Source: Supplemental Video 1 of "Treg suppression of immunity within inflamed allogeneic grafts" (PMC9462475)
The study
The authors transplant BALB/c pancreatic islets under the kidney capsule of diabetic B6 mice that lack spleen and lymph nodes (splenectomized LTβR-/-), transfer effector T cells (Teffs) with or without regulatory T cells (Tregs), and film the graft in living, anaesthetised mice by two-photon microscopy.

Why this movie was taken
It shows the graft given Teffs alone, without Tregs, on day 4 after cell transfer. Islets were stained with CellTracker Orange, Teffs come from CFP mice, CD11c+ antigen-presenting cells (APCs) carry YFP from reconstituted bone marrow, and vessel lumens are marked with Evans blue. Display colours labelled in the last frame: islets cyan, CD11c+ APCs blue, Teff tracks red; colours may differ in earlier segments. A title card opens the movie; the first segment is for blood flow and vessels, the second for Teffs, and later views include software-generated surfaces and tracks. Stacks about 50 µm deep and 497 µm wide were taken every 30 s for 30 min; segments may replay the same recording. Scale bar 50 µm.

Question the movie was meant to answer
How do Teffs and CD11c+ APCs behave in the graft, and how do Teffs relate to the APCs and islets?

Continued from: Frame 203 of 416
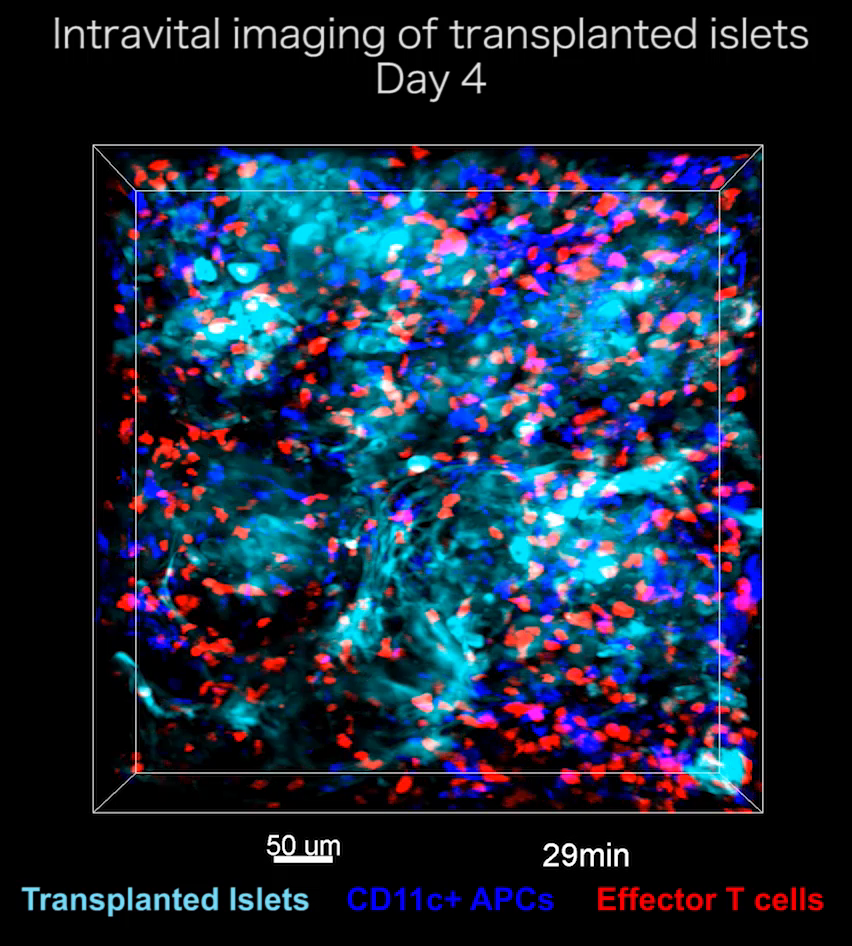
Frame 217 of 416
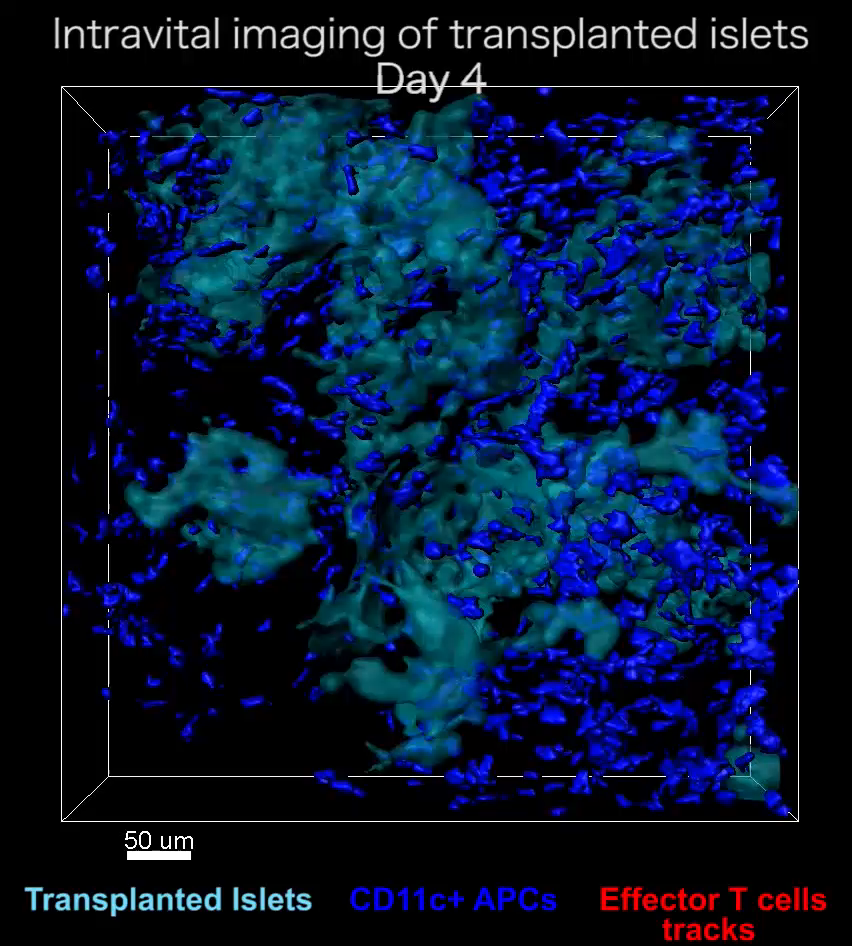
The host's CD11c+ APCs form an uneven network around and between the donor islets, seen more clearly now that software surfaces replace raw signal. They pack the cleft between the two upper islets and the islet-poor tissue beside the corner islet, and also crowd the islet beneath the elongated strand. Few lie over the encircled islet or in the tissue below it. Many are elongated and some join into chains, as interstitial dendritic cells or macrophages can, though the surfaces may fuse neighbours and omit dim cells. APCs at islet margins are well placed to take up donor antigen, but uptake is not shown.

Teffs have not left; they are simply hidden, with tracks to come. Just before, many occupied the APC-poor tissue around the encircled islet, so dense APCs cannot be the only cue holding Teffs in the graft. Vessel entry or islet-derived chemokines probably contribute.

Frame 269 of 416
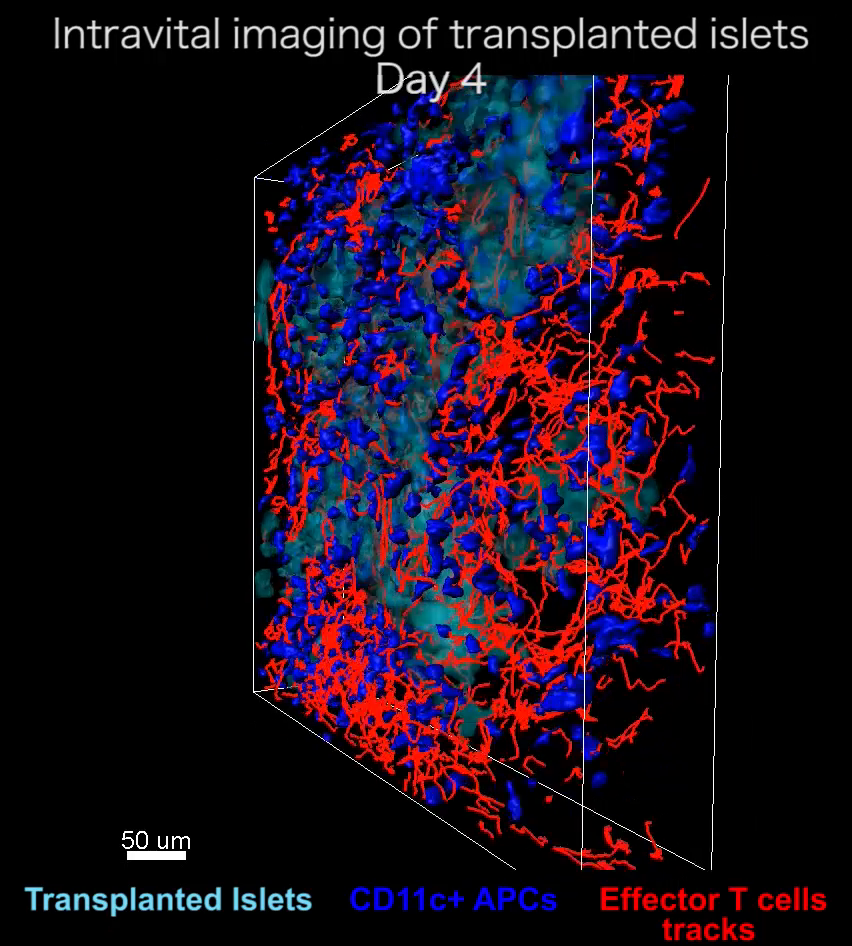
Teffs patrol most of the graft, and their accumulated paths differ more from cell to cell than from region to region. In the APC-packed, islet-poor tissue near the corner islet, paths look short, kinked and tangled from this distance, whereas around the APC-poor encircled islet many look longer and bend around it. The raw recording does not bear out a difference in motility: Teffs crawl at about 5 µm/min in both regions and are about equally straight and equally often confined. Overlap of many paths where Teffs are crowded, or tracks broken by the software, probably makes the corner region look more tangled.

This strengthens the reading of mobile Teffs with a confined minority, and of cues beyond APCs. T-cell receptor signalling on APCs could still stop individual Teffs, but a dense APC network does not visibly slow the whole population. Track density reflects Teff number as well as path length, so it does not measure arrest.

Seen edge-on, APCs occupy most of the imaged depth rather than a single sheet over the islets. Some muted tracks lie within or behind the islet surfaces, so islet entry is possible but unproven. The turning view adds no new biological time.

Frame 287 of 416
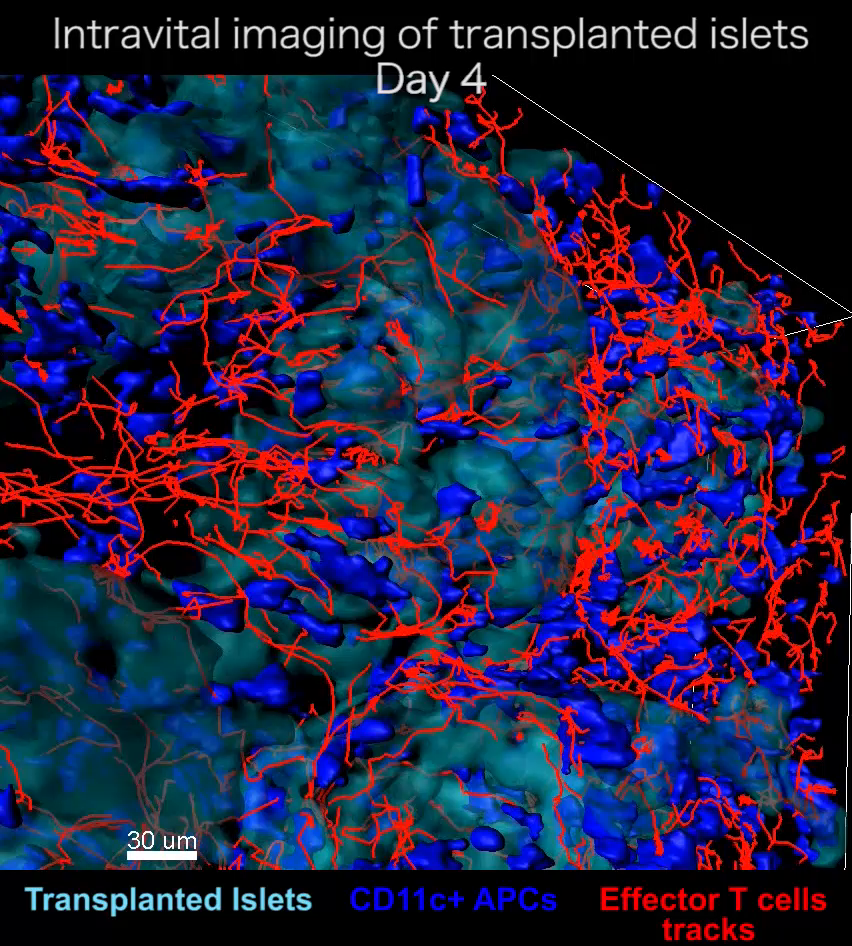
Teffs seem to travel along channels between islets and along islet margins, rather than crossing the graft at random. The turn has carried on past the graft's edge and brings its first face back into view, now closer up: long, roughly parallel tracks bundle in the gap between islets, and others curve along islet borders. Matrix fibres or vessels could guide them, as they guide T cells in other tissues, but neither is shown here. Along the flank, short knotted tracks lie among packed APCs around a smaller islet. That side is strongly foreshortened, so its tangled look may come partly from the angle and does not show that APCs confine the Teffs.

APCs cluster in clefts between islets, and several tracks pass close to them, consistent with brief scanning. A large islet shows faint, branching tracks and APCs through its translucent surface. They could be inside or behind it, so infiltration looks more plausible but is still unproven. These are accumulated paths from the same recording, with no new biological time.

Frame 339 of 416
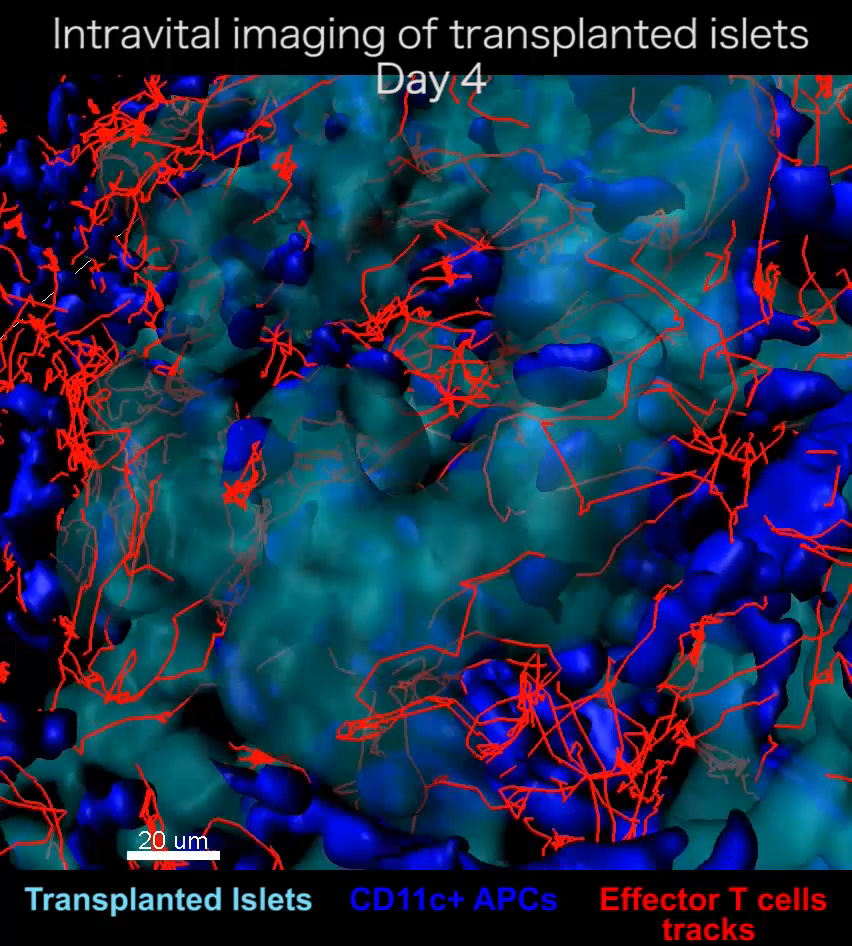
Teffs and APCs appear to have entered the donor islets, not just surrounded them. As the view closes in and turns, some APCs stay veiled by the islet surface from several angles. One elongated APC ends up half exposed and half veiled, as if straddling the islet border. Several Teff tracks also run from exposed to veiled along one path, which strengthens the case for islet entry and puts T cells within reach of donor MHC on endocrine cells. Smoothed surfaces could still misplace a border by a few microns.

The confined tracks now look like two behaviours. A tight knot beside an APC on the islet fits a Teff held in contact. In APC-lined pockets between lobes, straighter legs criss-cross, suggesting Teffs repeatedly searching a small space; tracking errors could contribute. Confinement near APCs therefore need not mean arrest. Tracks also cross islet faces, so channels are only one of their routes. This is the same recording, and killing is not shown.

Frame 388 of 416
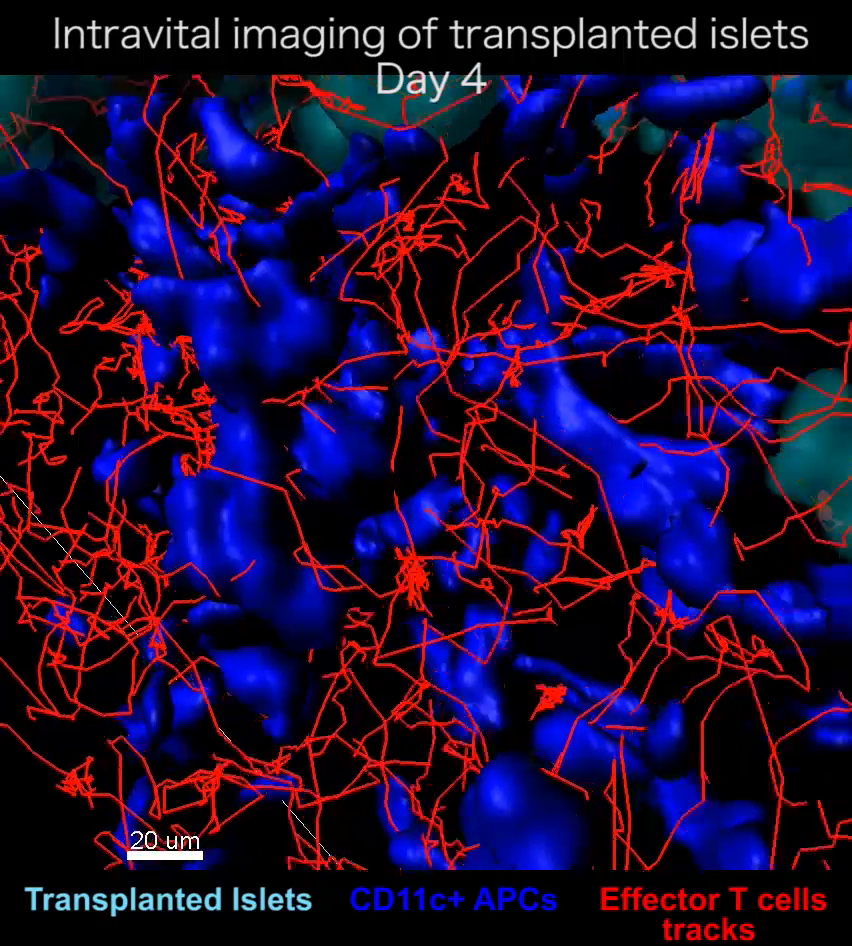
Beside the islets, Teffs search an APC-rich stroma, and a minority appear arrested. Seen close up, this islet-poor tissue holds many paths tens of microns long that weave between APCs, with kinks and crossings.

Several dense knots are only about one T-cell diameter wide, so those cells' centres barely moved over many time steps. Two knots lie against or close to APCs, as expected if T-cell receptor signalling held the cells there, but another sits in a gap with no modelled APC. Tangled paths also fill an APC-sparse margin, so APC density alone does not explain confinement.

Some APC surfaces span about 100 µm, so they are probably several cells clustered together. Such clusters could restimulate passing Teffs before they enter islets, though neither step is shown. The view has moved, not the biology; the recording is the same.

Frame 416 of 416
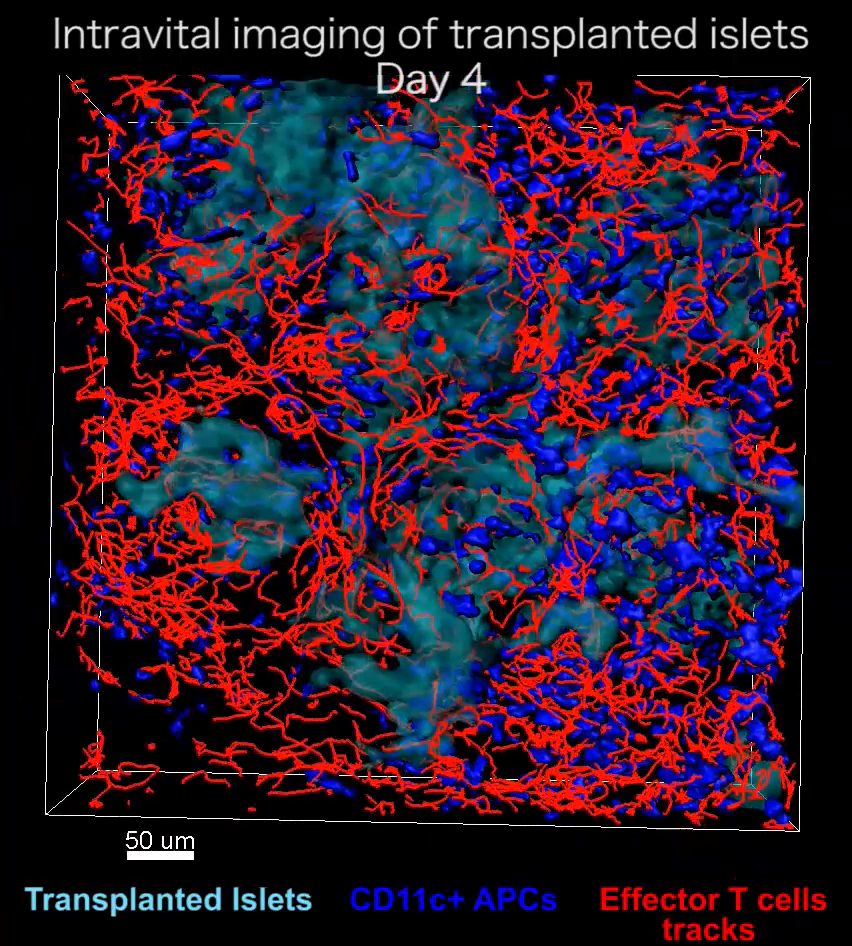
Without Tregs, Teffs patrol almost the entire graft: their half-hour paths fill the stroma and clefts, curve along islet borders and pass beneath several islet surfaces. On the small corner islet, one Teff path crosses the face and partly dips below it, which adds support for entry. Some of its straight legs look too long for a T cell to crawl in 30 s, so they may include linking errors.

APCs are concentrated on one side of the graft, yet Teff tracks are also dense and tangled in the APC-poor tissue beside the encircled islet, as expected if moving and confined Teffs mix on both sides. APCs may give some Teffs local stops, while chemokines, matrix and donor antigen probably help shape movement and arrest elsewhere.

Substantial islet tissue remains. The movie therefore shows widespread surveillance and probable infiltration, not killing; judging Treg restraint requires the graft given Tregs. The view is wider, but the recording is the same.

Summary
On day 4, the islet allograft is perfused, heavily infiltrated and still substantially present. Evans blue fills vessels between and around the islets over nearly 30 min, but single capillaries fill and empty repeatedly while the islet cells beside them hold still, so flow is probably intermittent. These vessels can nourish the endocrine cells and probably admitted the Teffs, though no cell is seen leaving one.

In the Teff segment (0-29 min, partly replayed), most Teffs rearrange continuously, at about 5 µm/min in the plane, while islet landmarks stay put. A sizeable minority stops: several dozen stay within about a cell diameter for ten minutes or more. APCs form an uneven network that changes more slowly. Over one bright donor cell, Teff signal appears early, clears at about 5.5-11 min, covers most of it from about 12.5 to 20 min, leaves, and partly returns by 29 min, while the cell keeps its label. Teff cover over the islet beside the paired bright cells roughly doubles and then partly eases.

Surfaces and accumulated tracks, with no new biological time, show Teffs moving through the stroma, along islet borders and probably into some islets. T cells thus search widely with local stops. Killing is not visible.

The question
The movie answers partly. Raw signal (frames 90-203) shows mostly mobile Teffs, an arrested minority, and changing Teff-APC overlaps. Crawling speed and the share of confined Teffs are similar in APC-rich and APC-poor tissue, so APC density does not by itself set Teff motility. Tracks (frames 269-416) show Teffs weaving among APCs, with compact knots, some beside APCs and one without a modelled APC nearby. Teffs also crowd APC-poor tissue, so APCs are not their only cue. They border the islets, and tracks running beneath islet surfaces (frames 339 and 416) make entry probable. Overlap does not prove contact, and smoothed surfaces blur borders. Duration of true contacts, antigen recognition, killing and the effect of Tregs remain unanswered.

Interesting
1. Teff tracks are dense beside the encircled islet, where APCs are sparse (frame 416), and Teffs there crawl and stop much as they do among APCs. Chemokines, vessel entry or donor antigen could gather and hold them. The pattern is fairly sure; dim APCs may be missed, and the cause is open. In infiltrated islets of diabetic mice, removing CD11c+ cells strongly reduced T-cell entry, whereas losing CXCR3 and CXCR6 together did not (PMC6365440). Test: map vessel exit sites, then deplete CD11c+ cells and separate effects on entry from effects on motility inside the graft.

2. Some Teffs follow parallel or curved routes between islets (frames 287 and 416). Matrix or vessels might guide them, or islet borders simply confine them. The alignment is moderately sure; guidance is a guess. Test: co-image collagen by second-harmonic signal, Evans blue and Teffs, compare track angles with randomised paths, and disturb the matrix.

3. Teff signal returns to one donor cell, once for about seven minutes, and another Teff spot beside the same islet stays occupied for over 20 min (frames 147-203). Prolonged contact could let damage accumulate, as repeated sublethal hits do in tumour cells (PMC8410835), or the Teff may lie at another depth. The overlaps are sure; contact is not. Test: use single optical planes with calcium and caspase reporters in islet cells for hours, comparing donor-matched and allogeneic islets.

